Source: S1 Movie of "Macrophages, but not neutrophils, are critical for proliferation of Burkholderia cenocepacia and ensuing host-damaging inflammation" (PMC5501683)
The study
The authors infect zebrafish embryos with bacteria of the Burkholderia cepacia complex, opportunistic pathogens of people with cystic fibrosis, and test what macrophages and neutrophils each do during infection.

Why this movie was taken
It belongs to experiments in which bacteria are placed under the skin rather than into the blood, to look at neutrophils meeting bacteria on tissue surfaces. A living mpx:GFP embryo was injected subcutaneously at 50 h post fertilisation with B. cenocepacia (strain K56-2 according to the text), at a lower dose than in a companion movie of another species. Green: GFP in neutrophils. Red: bacteria expressing DsRed. Macrophages carry no label in this line. Single panel; each frame is a confocal maximum-intensity projection (19 steps of 2 µm), every 90 s from 20 min after injection, for 75 min (50 frames). No clock or scale bar is visible in the frames supplied.

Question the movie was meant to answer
How do neutrophils behave around bacteria placed under the skin, and where are the bacteria relative to the green cells over time?

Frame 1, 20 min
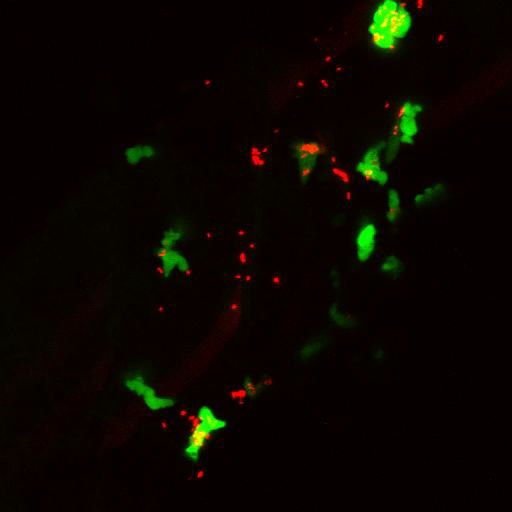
Neutrophils have already gathered at the subcutaneous injection site by 20 min, and several are in contact with *B. cenocepacia*. These short-lived phagocytes crawl by actin-driven protrusion toward wound signals, chemokines and bacterial products, then engulf microbes and expose them to granule enzymes and oxidants. In earlier zebrafish work, neutrophils took up bacteria poorly from fluid but swept them efficiently off tissue surfaces, so placing bacteria under the skin tests them where they should perform well. The needle wound itself probably contributes to recruitment.

A dozen or more mpx:GFP cells are present, many elongated, bent or lobed as crawling neutrophils are, and varying in GFP level or depth. DsRed bacteria overlap several of them. The most heavily loaded is a large, rounded GFP mass with many bacterial spots, either one engorged neutrophil or several packed together. Other neutrophils show few or no bacteria.

Many bacteria still lie apart from any GFP cell, as scattered spots and compact clumps. The spots may be free on the tissue, while the clumps could be aggregates or bacteria inside unlabelled macrophages. Because depth is collapsed in the projection, overlap suggests uptake but cannot separate engulfed bacteria from those above, below or stuck to a neutrophil; bacteria that travel with a moving cell would be stronger evidence.

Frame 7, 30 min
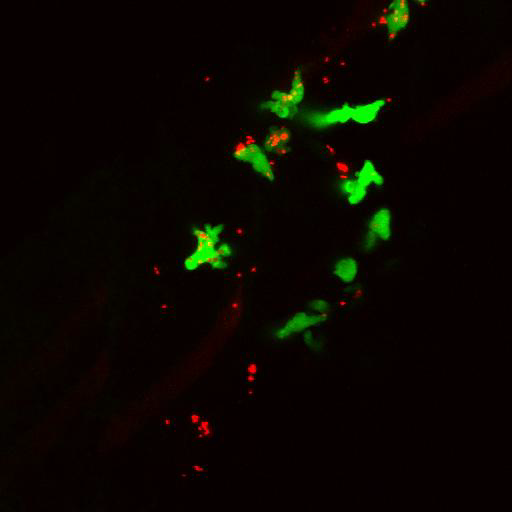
Neutrophils are now patrolling the tissue surface and collecting bacteria as they go, rather than holding at the injection site. One crawled through the central group of scattered *B. cenocepacia*; several spots vanished from its path as spots appeared within its outline, which is good evidence of surface uptake. A loaded neutrophil left the lower bacterial patch and kept its spots through repeated shape changes, so these are probably engulfed or firmly attached. It left other bacteria behind, so clearance is patchy.

Another neutrophil, initially almost free of bacteria, gained a few spots on its way to a previously isolated clump, which it now overlaps. Bacterial products or chemokines may have guided it, though a chance encounter is possible.

The large rounded mass shed bacteria-carrying cells, so it was several packed neutrophils rather than one engorged cell. A weakly GFP-positive, heavily loaded cell moved much less; it may be a dim neutrophil or a macrophage with weak reporter expression.

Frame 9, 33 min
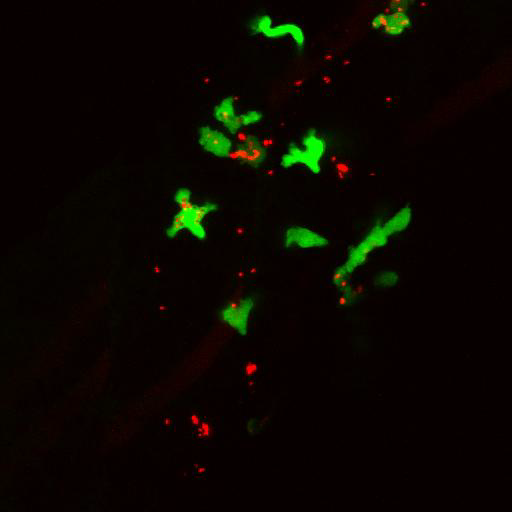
Contact with bacteria is not reliably becoming uptake: neutrophils crawl up to *B. cenocepacia*, or across it, and often move on without it. The neutrophil that overlapped the edge of the upper clump crawled off carrying only a few spots, leaving the clump largely behind, so most of it had not been engulfed. The weakly GFP-positive, heavily loaded cell then shifted toward these bacteria and now overlaps many of them. It is less stationary than it seemed, but could still be a dim neutrophil or a macrophage.

The brightest neutrophils also passed bacteria by: one left the neighbouring clump in place, and another left behind a spot it had covered. A fainter neutrophil reached the lower cluster, then turned back, leaving most of it there. Perhaps clumps are hard to detach or engulf.

By contrast, the loaded neutrophil stretched, re-branched and moved with its bacteria, strengthening the case for internalisation or firm attachment.

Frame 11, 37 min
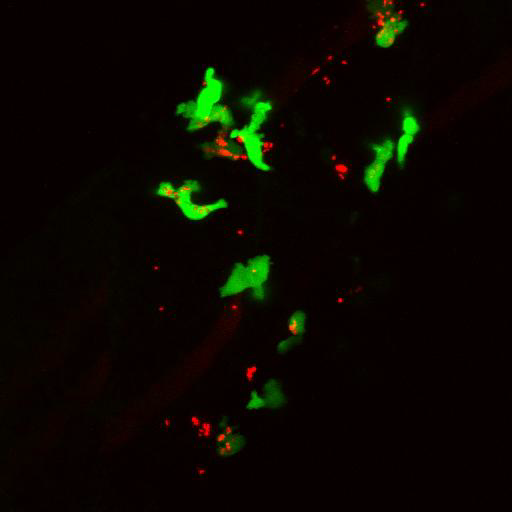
Neutrophils are now converging on the heavily loaded, weakly GFP-positive cell. Two of the brightest crawled in from opposite sides within about 3 min, one stopping across the neighbouring bacteria and the other among neutrophils already there. Bacterial products or neutrophil-derived attractants such as leukotriene B4 could draw them in, but two arrivals do not establish swarming.

Uptake still varies between cells. A small loaded neutrophil separated from a chain of cells and carried its bacteria toward the lower patch, as firm attachment or engulfment would allow, yet an adjacent spot stayed behind. Two mid-level neutrophils met over a pair of spots: one is no longer visible, the other persists in place, and a third that one of them had covered was left.

Other neutrophils, one already carrying bacteria, appeared beside the lower clumps, probably from outside the imaged depth; the clumps remain. One upper spot shifted steadily without any GFP cell, perhaps carried by an unlabelled macrophage.

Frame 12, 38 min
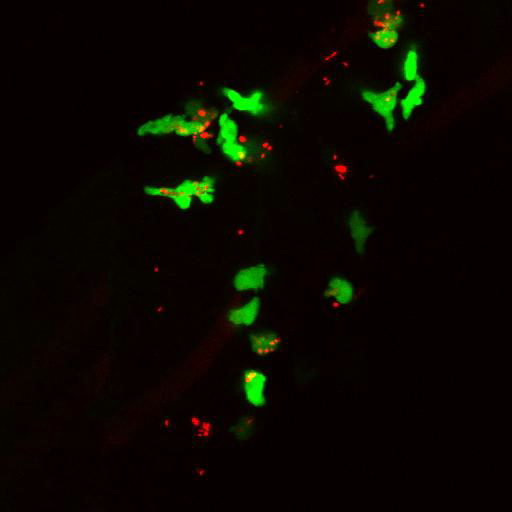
Neutrophils keep probing bacteria, and the gathering at the heavily loaded, weakly GFP-positive cell has rearranged rather than tightened, so there is still no clear swarm. The brightest neutrophils there changed shape and position within one interval, and another stretched away from the group. The bacteria under them now sit in separated groups, at least two of which have faint GFP around them, so the single dim cell described earlier was probably two or more overlapping cells.

Elsewhere, neutrophils reached new targets. A bright one now covers the clump above the lower patch, and another has reached the isolated upper spot, but both sets of bacteria stay roughly in place, so contact is clearer than uptake. One of the separating central pair covers a spot no longer visible, perhaps engulfed or masked by GFP. A neutrophil that appeared beside the right-hand bacteria, probably from outside the imaged depth, now touches them.

The clump by the departing right-hand neutrophils and the lower clump remain uncovered, so sampling is still patchy.

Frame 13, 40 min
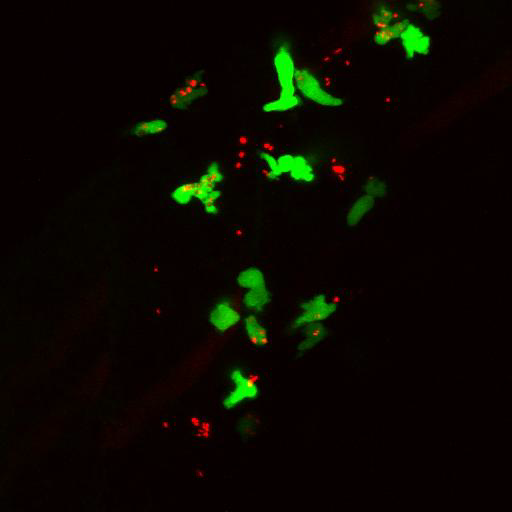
The gathering around the heavily loaded, weakly GFP-positive cells has come apart, which argues further against a sustained swarm. One dim cell moved away with several *B. cenocepacia* spots still grouped inside its outline, and a smaller loaded neutrophil lies beside it. This shared movement supports cell-borne bacteria, probably internalised, but the dim cell's identity remains unresolved.

The bright neutrophil covering the neighbouring bacteria apparently crawled away, exposing three spots close to where they had been. Its contact had not become uptake of those bacteria. A similarly bright cell now lies between nearby spots and the right-hand clump, which is still uncovered.

The branched neutrophil from the upper right probably became the elongated cell now near the upper scattered spots. One spot formerly within its outline stays exactly where it was, so that overlap was not capture, although another may have travelled with it. Neutrophils also pulled partly off the clump above the lower patch and off the isolated right-hand spot, leaving both behind. Fast crawling may make many encounters too brief for firm attachment.

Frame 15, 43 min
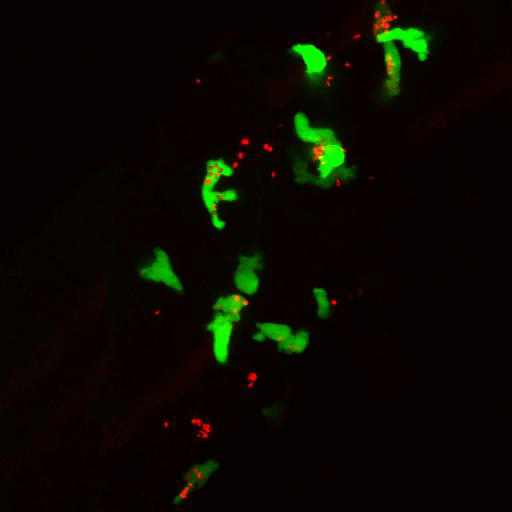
Neutrophils are now working on the right-hand *B. cenocepacia* clump, which they had left untouched. A very bright cell rounded up against it first, with a dim cell close by; within 90 s a third, mid-level cell stretched in from above. Only then did the clump shift and split, with fragments in and around the overlapping cells. Neutrophil traction probably pulled it apart, which could yield pieces small enough to engulf. Attractants could explain three arrivals, but this is not yet a swarm.

The well-loaded central neutrophil kept its bacteria while extending branches, one almost touching the string of spots. Several of its bacteria sit in small gaps in the GFP, as phagosomes that exclude cytosolic GFP would look; bacteria merely lying over or under the cell would not dim it, so this favours engulfment. Single spots disappeared under a triangular neutrophil and near the tips of two loaded ones, suggesting capture, though GFP could mask them. The clump above the lower patch was again abandoned.

The dim, loaded upper-left cell faded from view with its bacteria, passing a single spot that has lain there since the start. It probably left the imaged depth, so this loss is not evidence of killing.

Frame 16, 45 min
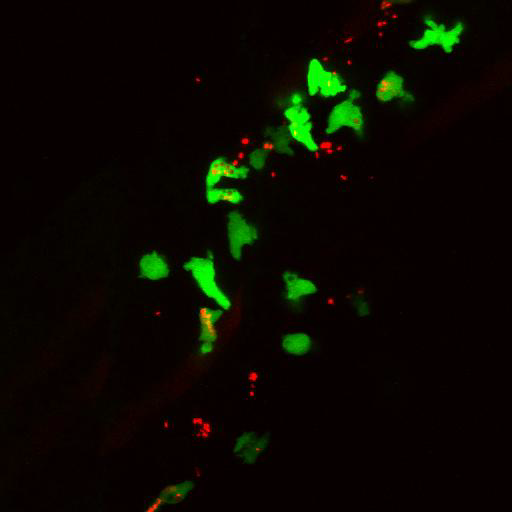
The neutrophils at the right-hand clump have already dispersed, so this was another brief encounter rather than a swarm. The bright cell stretched away and the others probably withdrew too, exposing a core of *B. cenocepacia* only slightly smaller than before and several separate fragments. The core now lies about half a neutrophil length from where it was, while one rod stayed at the old site. That fits traction moving and breaking up the clump. A few spots lie within the bright cell and a nearby mid-level one, but the bacteria left bare cover no less area than before contact, so little if any of the clump was taken up.

At the upper edge, several spots inside a dim, loaded cell's outline are now bare, with only a sliver of GFP left there. That cell probably crawled out of view, so some of its apparent load had not been internalised. The loaded cell below it rounded up with its bacteria still inside its outline, as engulfment would predict.

The central loaded neutrophil withdrew its lower branch while bacteria shifted with its remaining arms, as intracellular cargo would, yet the neighbouring string stayed put. The lower clumps remain uncovered.

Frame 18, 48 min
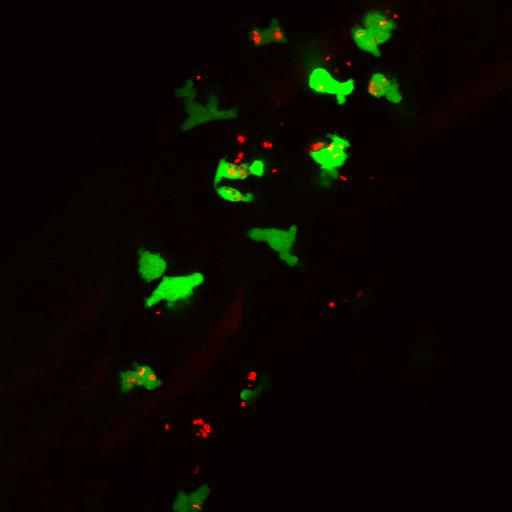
Neutrophils are returning to bacteria they had already sampled, so uptake here looks like repeated short attempts. A bright neutrophil moved back onto the right-hand *B. cenocepacia* clump; the core now sits shifted at its margin, with several spots inside its outline, consistent with further traction and perhaps uptake.

The central loaded neutrophil is constricting into two bacteria-containing parts. Its upper and lower arms formed one continuous GFP body until 45 min and are now joined by a narrow neck, the lower part holding about a third of the area. Together they cover the same area as the earlier cell, so one cell is probably pulling itself apart, although two closely attached neutrophils could look similar.

The left-hand loaded neutrophil crawled nearly two cell lengths down the tissue, rounding up as its row of bacteria rearranged inside it, as engulfed or firmly held bacteria would. Another loaded cell, dim, came in over the upper edge with its own bacteria; if it is the one that faded at 43 min, it kept its load while out of view.

Contact still often fails. Dim neutrophils crossed beside the central string without clearing it. Another probed the clump above the lower patch, where a lower spot shifted but the main clump stayed. The lower clump remains untouched.

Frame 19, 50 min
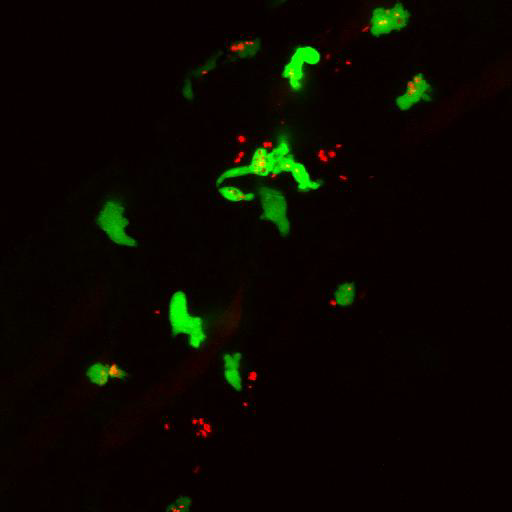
Neutrophils have again left most of the right-hand *B. cenocepacia* clump behind, and some are now gathering around the central loaded cell. Within 90 s the bright neutrophil left, exposing the clump as separate fragments. This supports disruption by traction but weakens the case for substantial uptake, although the bright cell or cells now stretched toward the centre contain a few spots that may have come from it. A mid-level neutrophil also moved up beside them. Neutrophil-derived attractants could be drawing them, but one close approach is not a swarm.

The main part of the central loaded neutrophil moved toward the newcomers and drew the neck out into a long tail. The tail still ends at the smaller, bacteria-containing part, which stayed at the old position and probably anchors it. Bacteria in the main part advanced and regrouped in the cell body, strong evidence for carried cargo, while the nearby string stayed put. Loaded neutrophils at the upper right and lower left also moved with their bacteria.

A dim neutrophil appeared at the isolated right-hand bacteria, probably from another depth. Another left the clump above the lower patch in place, and the lower clump remains uncovered.

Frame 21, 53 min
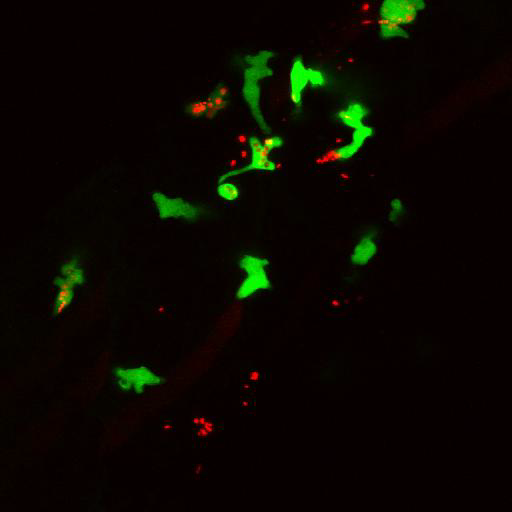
Neutrophils are pulling on *B. cenocepacia* more clearly than they are engulfing it. The bright cells left the centre, so the gathering there did not become a swarm. They stretched back across the right-hand clump, then separated within 90 s. One now points away from the clump, which has been drawn into a string at that cell's near end, in line with its body and nearly twice its compact length. This is the best sign so far of traction, probably from bacteria stuck to a retracting rear, and most still lie outside the GFP outline. The string also covers more area than the clump did, so part of its length may come from bacteria recorded repeatedly as they moved during the z-stack.

The smaller part of the central loaded neutrophil has rounded up with its bacteria at the end of the thin tail. The main part extended an arm over a pair of previously bare bacteria, but the pair has hardly moved, so capture is unproven.

The dim upper-left cell and the left-hand loaded neutrophil moved several spots with them, as carried cargo would. Neutrophils also left the isolated right-hand bacteria and the clump above the lower patch, both still in place; the lower clump remains uncovered.

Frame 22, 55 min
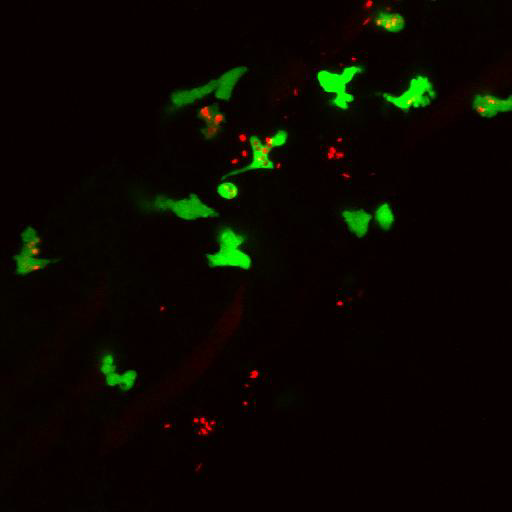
Neutrophils have released the right-hand *B. cenocepacia* clump, and the bacteria drawn out behind the bright cell have gathered back into a compact group near their earlier site. If the stretch was real rather than movement during the z-stack, this recoil suggests that they were under tension while tethered to tissue, matrix or an unlabelled cell, perhaps a macrophage, and that the neutrophil's grip failed. The compact group covers about as much area as it did before neutrophils first reached it, so repeated pulling has produced little visible uptake. The bright cells are now farther up, one carrying only a few spots.

The rounded lobe of the central loaded neutrophil has shifted off the pair it covered, leaving one spot bare. A spot at the tip of an upper bright neutrophil also stayed behind when that cell moved.

Established loads behave differently. The left-hand neutrophil crawled up the tissue with its bacteria, and the dim upper-left cell shifted and compacted with its spots, as internalised cargo would. A loaded neutrophil has appeared at the right edge. The lower clumps remain uncovered.

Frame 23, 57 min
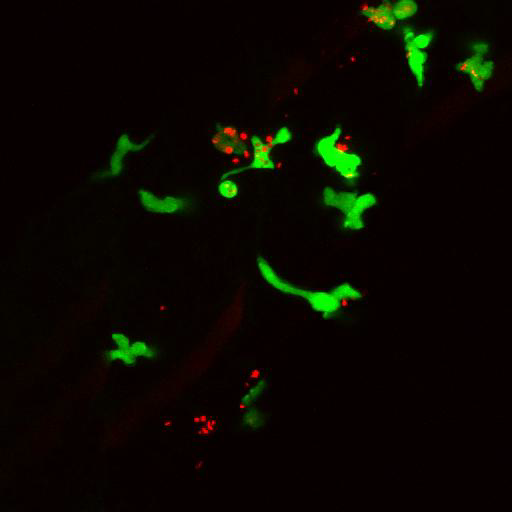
Neutrophils are re-engaging *B. cenocepacia* they had let go, so failed contact does not end the search. A very bright cell, probably one of those just above, came back within 90 s and now curves around the right-hand clump. The main group and its small neighbour shifted together, which suggests pushing or pulling on a linked aggregate, but most remain outside the cell. Two mid-level neutrophils moved up below it; shared attractants might draw them.

The bright cells below the centre apparently crawled to the isolated right-hand bacteria, one drawn out with a long trailing rear, typical of fast migration. The bacteria barely moved, so this is contact only. Dim neutrophils also appeared among the lower patch, probably from another depth, while the lowest clump is still untouched.

The dim upper-left cell moved against the bacterial string and spread out, its spots redistributing inside it, as internalised cargo would. The string stayed put. The left-hand loaded neutrophil, which had been crawling steadily toward the edge of the field, is gone with its bacteria, probably out of the field rather than killed with its load.

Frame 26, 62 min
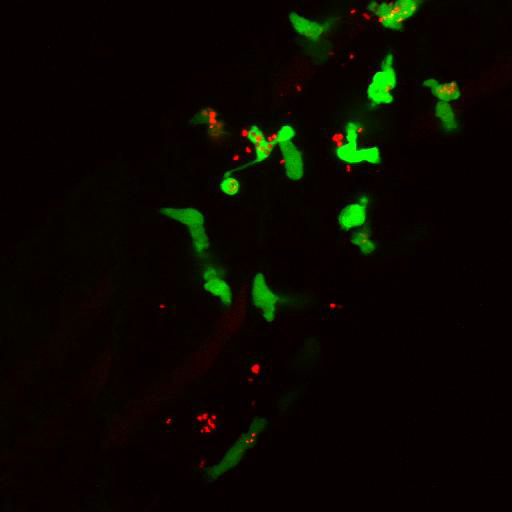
Neutrophils now differ most in how they move: those with few or no bacteria keep crawling several cell lengths between targets, while the central loaded neutrophil stays put with its tail anchored. Its arms still hold their spots, and the rounded, bacteria-containing body at the tail's end has barely moved. A heavy load may slow crawling, or the cell may have committed to nearby bacteria. Two mid-level neutrophils approached it separately; one soon left, so this is still not a swarm.

The very bright cell released the right-hand *B. cenocepacia* clump, covered it again, then pulled largely free, with most bacteria still outside. Another bright neutrophil briefly covered the clump above the lower patch and left it.

The dim upper-left cell withdrew from the string with its own spots regrouping inside it, strengthening the case for internalised cargo. An elongated neutrophil carrying a few spots passed beside the lower clump, which remains intact, so proximity alone does not ensure engagement.

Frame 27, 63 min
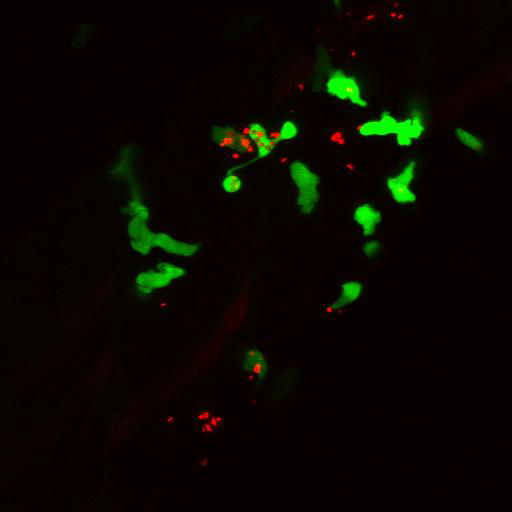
Neutrophils have dropped another set of *B. cenocepacia* at the upper edge: the bright group there left within 90 s, exposing several spots close to where it had covered them. Much of that apparent load was therefore overlap or loose attachment, not engulfment.

The very bright cell probably crawled off to the right, leaving the right-hand clump bare, compact and in place. A mid-level neutrophil also withdrew from the central loaded cell, showing that the rounded lobe belongs to the loaded cell, joined by a thin bridge that passes beside a pair of bacteria without clearly enclosing them. That cell's spots and anchored tail barely moved, so it is still holding its position.

The dim upper-left cell crawled back with its load and now overlaps part of the string, whose spots remain close to their former positions, so uptake is unproven.

Elsewhere, a neutrophil tip touches the isolated right-hand bacteria, and a dim cell covers the clump above the lower patch, with an extra spot it may have carried in. The elongated lower cell is gone, and the lower clump remains.

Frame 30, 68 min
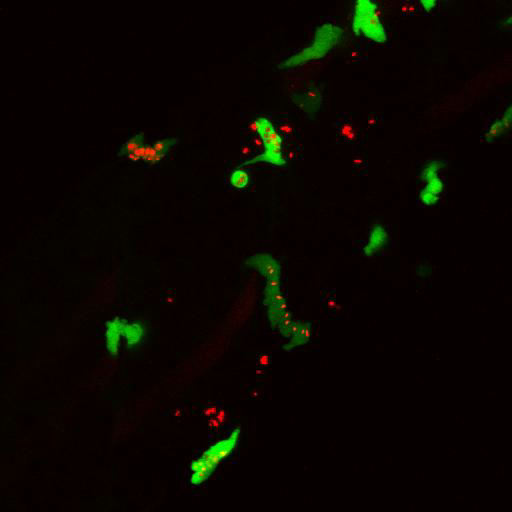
Neutrophils holding bacteria keep them while moving, whereas brief contact still leaves most *B. cenocepacia* behind. The dim upper-left cell crawled about two cell lengths away from the string with its spots packed together, its strongest transport evidence yet. The string stayed beside the central loaded neutrophil, so overlapping it was not capture.

The central neutrophil drew in its rounded lobe, leaving the pair of bacteria beside the former bridge bare and in place, so they were probably never engulfed. Its internal spots, anchored tail and bacteria-containing round body persist.

The dim cell on the clump above the lower patch left with probably just the extra spot it brought. By 68 min a similar cell appears stretched with an evenly spaced row of spots, but it held only two 90 s earlier: fast crawling during the z-stack probably recorded the same bacteria repeatedly, so this is not sudden uptake. The bright neutrophil below the lower clump also contains spots, perhaps similarly multiplied, and covers a previously bare one. The lower and right-hand clumps remain.

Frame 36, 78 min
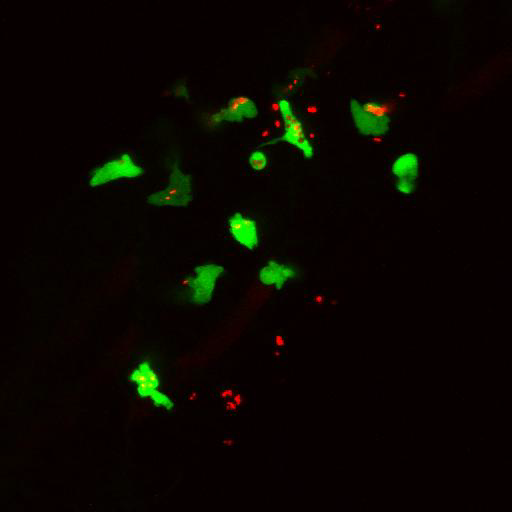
Neutrophils that hold *B. cenocepacia* now move it across the tissue while most bare clumps stay put; the tissue drifted as a whole, so movement is judged against those clumps. A bright neutrophil crawled in from the right and kept a few spots through repeated shape changes. The dim upper-left cell disappeared with its load, and a similarly loaded cell later appeared near the string, showing again that such losses need not mean killing.

The central neutrophil stretched its arms but kept its spots, tail and neighbouring round body. Its bacteria still sit in gaps in the GFP, as they have since about 40 min. Persistence of these gaps through such shape changes supports internalisation in phagosomes.

Probing remains inefficient. Dim cells visited the right-hand clump and left it; a mid-level neutrophil has just covered it, spreading bacteria along its margin, perhaps by traction. The bright neutrophil below the lower clump touched it and left with its own spots, exposing the spot it had covered at 68 min, so that overlap was not capture.

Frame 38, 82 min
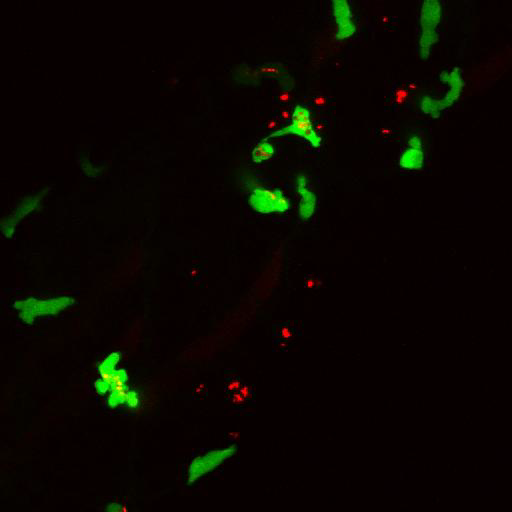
Neutrophils are still separating into cells that transport *B. cenocepacia* and cells that touch it and move on. The mid-level neutrophil on the right-hand clump withdrew within 90 s, and the bacteria spread along its margin regathered into a compact group. They did not return to their old place: allowing for tissue drift, the clump was dragged about half a cell length and stayed there, with no clear loss of bacteria. The grip moved the clump but did not engulf it. A similar cell left the single spot at its edge in place and crawled away.

By contrast, two bright neutrophils, one nearing the center and one at lower left, changed shape repeatedly while their spots rearranged inside them, as internalised cargo would. The central neutrophil kept its load. Its tail has thickened and again looks continuous with the round body, as expected if the two parts came from one cell, and the body now has larger GFP-poor spaces around bacteria that resemble phagosomes.

Two dim loaded cells disappeared, probably from the imaged depth. Bacteria-free neutrophils entered from above and below, one stopping just short of the lower bacteria. An isolated right-hand spot shifted without visible GFP, perhaps carried by an unlabelled macrophage.

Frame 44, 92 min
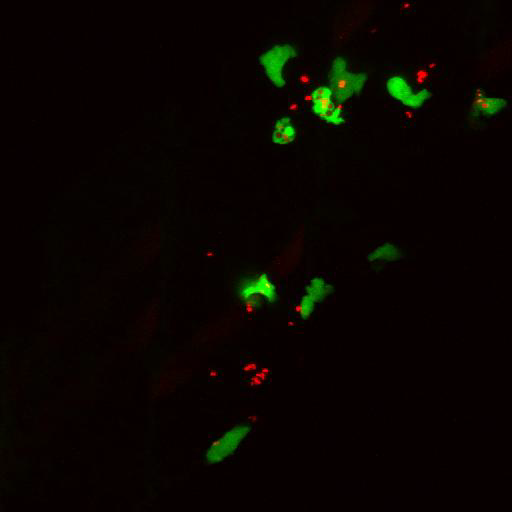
The heavily loaded central neutrophil has lost its link to the round body: the tail thinned over about 3 min, then disappeared by 87 min while both ends stayed in place. Both kept their *B. cenocepacia* and now show clearer round, GFP-poor spaces around bacteria, probably spacious phagosomes. Since the body arose when one continuous GFP cell constricted at 45–48 min, it is most simply a pinched-off piece, although two neutrophils that had stuck together are not excluded. Persistent immobility and vacuolation could also mean the cell is stressed, though neither part has lost GFP.

Neutrophils with lighter loads keep travelling. One crawled from below the centre toward the lower patch with its spots, and the lower-left one carried its bacteria out of view. A lone group of bacteria, with no clear GFP around it, apparently travelled down to the clump above the lower patch and then sideways past it, leaving that clump behind, before the arriving neutrophil curved around it. An unlabelled macrophage may have been carrying it.

Two neutrophils visited the central cell in turn. The first re-exposed a spot it had covered; the second now covers another, still in place. The right-hand and lower clumps remain.

